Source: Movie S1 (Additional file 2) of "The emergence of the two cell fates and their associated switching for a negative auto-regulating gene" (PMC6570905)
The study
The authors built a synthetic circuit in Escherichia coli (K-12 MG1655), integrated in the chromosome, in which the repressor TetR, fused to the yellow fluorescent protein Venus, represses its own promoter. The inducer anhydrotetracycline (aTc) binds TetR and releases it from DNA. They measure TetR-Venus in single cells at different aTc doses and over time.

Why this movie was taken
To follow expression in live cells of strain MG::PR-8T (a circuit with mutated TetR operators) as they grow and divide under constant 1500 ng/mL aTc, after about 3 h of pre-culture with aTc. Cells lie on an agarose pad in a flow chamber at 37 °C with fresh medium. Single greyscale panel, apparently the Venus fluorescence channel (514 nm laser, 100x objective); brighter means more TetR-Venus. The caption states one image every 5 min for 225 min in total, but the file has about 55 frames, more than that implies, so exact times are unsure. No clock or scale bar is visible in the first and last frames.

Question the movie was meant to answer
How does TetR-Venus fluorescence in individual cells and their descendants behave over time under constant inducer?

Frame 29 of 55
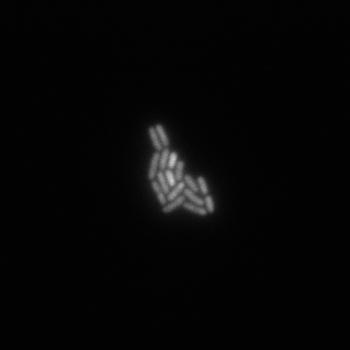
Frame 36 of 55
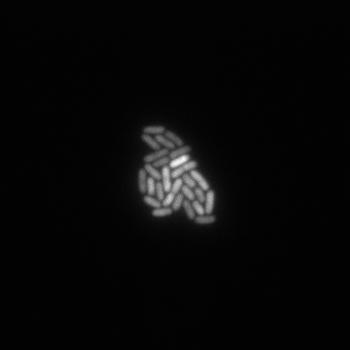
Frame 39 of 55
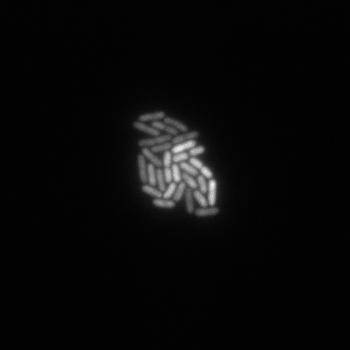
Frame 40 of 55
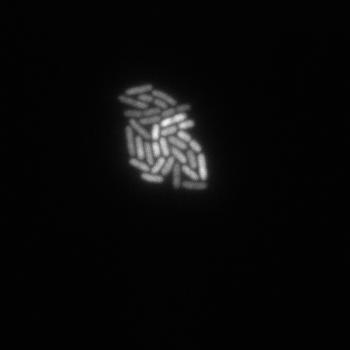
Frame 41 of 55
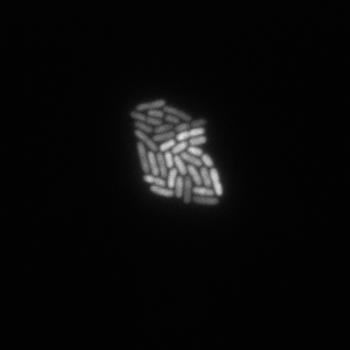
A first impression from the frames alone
One family is both bright and slow to divide over two successive generations. Seen: the right-edge cell is born around frames 26-27 and separates only at about frames 42-44, whereas its sister divides by about frame 38. The right-edge cell's daughters have not divided by frame 55. Its sister's two daughters, born near frame 38, also go about 15 or more frames, with only the inner one deeply pinched at the end. The colony doubles about every 10-11 frames. All members become bright. Inference: slowness and high TetR-Venus are inherited together, as a coupled state rather than as a passing promoter burst. Slow growth reduces dilution of repressor, and high TetR-Venus (or high internal aTc) may in turn slow growth, which would reinforce the state despite negative autoregulation. The background describes no growth feedback.

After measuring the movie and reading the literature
Slower-growing bacterial families tend to become brighter
In one E. coli colony two sister clones of seventeen grew about 1.5 times more slowly than the rest and rose from just below to 1.6-1.7 times the colony's average brightness, and the order of events there points to weaker dilution of the fluorescent repressor, although a second colony confirms the link but not the order.

What could not be tested comes first: there is no second reporter, no inducer measurement and no movie of the non-repressing control. The order of events is supported in one colony and unresolved in the second.

The observation is real. Two sister clones of seventeen, founded at frame 28 on the right edge, doubled their area in 19.1 and 17.7 frames against 11.9 +/- 1.3 for the other fifteen. They remain the slowest two with a brightness-insensitive area. Division timing is weaker: of six cells, three have clearly long intervals, one is ordinary (10 frames) and two are cut off by the end of the movie. The family was chosen for being slow and bright, so its extremeness is post hoc; but the link holds over the other fifteen clones (rho -0.62).

In this colony growth appears to lead. The family began slightly dim and ended at 1.66-1.73 times the mean; its mother was already second slowest of seven while dim. From frame 28, early growth predicted brightening (rho -0.84) and starting brightness did not significantly predict growth. Brightening falls with growth with a slope near the -1 of dilution, somewhat shallower with less coupled measures.

Several results go against a simple story. In later windows of the same colony bright clones do grow more slowly afterwards (rho about -0.4). In Movie S2 slower clones are again brighter (4 of 4 windows), but growth does not significantly lead, growth is barely inherited, and area-based slopes are shallow. The family also gained about 1.5 times more fluorescence per area than usual, so production may be raised too, as a shared cause such as more inducer would do. In Movie S3, at low inducer, the link is absent, but links are poor there.

The claim that high TetR-Venus slows growth and locks the state in is therefore not shown, nor excluded as a minor effect. Against it, the authors' P39K control is brighter yet cycles faster (38 against 46-47 min; one colony against two).

The paper raises slow growth as a cause of bimodality and dismisses it, stating comparable growth in both states. By eye, its three Fig. 4A trajectories have their longest division gap during rising or high signal. Supplementary time-lapse figures could not be displayed. The nearest known case is multi-generation RpoS pulses with dilution. What is left as new is the measured association in this circuit; how much of the bimodality it explains is unknown.

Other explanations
1. High TetR-Venus slows growth and so reinforces itself: about 15% as main cause, and a minor contribution is not excluded. For: the brightness-to-later-growth correlations in S1 frames 35-45 and in S2; of the three brightest frame-28 clones (4, 7, 12), two were slower than the 13.3-frame median in frames 28-41 (15.3, 14.9; the third at 13.3). Against: the family slowed while dim; over frames 28-55 those three doubled in 13.1, 12.2 and 13.4 frames, far from the family; the paper's P39K control colony at the same dose is brighter (910 versus 556 and 591) yet cycles faster (38 versus 46 and 47 min), one control colony against two.
2. Shared cause, such as more inducer or stress in the family, slowing growth and raising production: about 20% as main cause. For: higher gain per area; the 50 ng/mL colony doubles in 2.5-2.8 frames of a stated 8 min, though clocks are uncertain. Against: nothing direct; not testable.
3. Passing promoter burst with no growth change: under 5% for this family, contradicted by growth; inherited expression differences without growth differences remain likely for part of the brightness spread in S2.
4. Edge or nutrient position: under 5%; edge distance against growth rho -0.46 to +0.36, mixed sign.
5. Old-pole ageing or a mutation could cause the slowness; untested.
6. Tracking or threshold artefact: under 5% for the family.

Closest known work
Nearest opened: PMC6297224 (passages): in E. coli lineages RpoS activity anticorrelates with growth, forms multi-generation pulses and is concentrated by weaker dilution. Same: slow and bright inherited together. Differs: RpoS itself represses growth; for TetR-Venus that is not shown. Left as new: only the measurement of this association in a TetR self-repressor colony whose authors report comparable growth.
PMC6570905 (source, opened): same colony, opposite statement on growth.
PMC6192656 (passages): theory of expression-growth correlations with a dilution mode, discussing Kiviet 2014 (not opened).
PMC3847955 (passages): dilution and growth-dependent synthesis of unregulated genes; population averages.
PMC9518899 (passages): model of bistability from growth feedback without positive feedback; theory.
PMC10853785, PMC3700772 (titles and openings only): growth feedback on circuits; population growth obscuring hysteresis.

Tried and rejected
First tracking run gave no output and was replaced. The first clone script crashed on a window with a zero-area clone; later fits skip such frames or clones. One frame-17 clone had a negative doubling time from a link error and is excluded; a very fast clone beside it (5.6-6.0 frames) is probably inflated by the same error. Division intervals alone rejected as evidence because of censoring. Edge position rejected. My earlier statement that starting brightness never predicts growth in S1 was too strong: true for frames 24-44 and 28-55, not for frames 35-45 or 35-49. S3 used only as a weak negative.

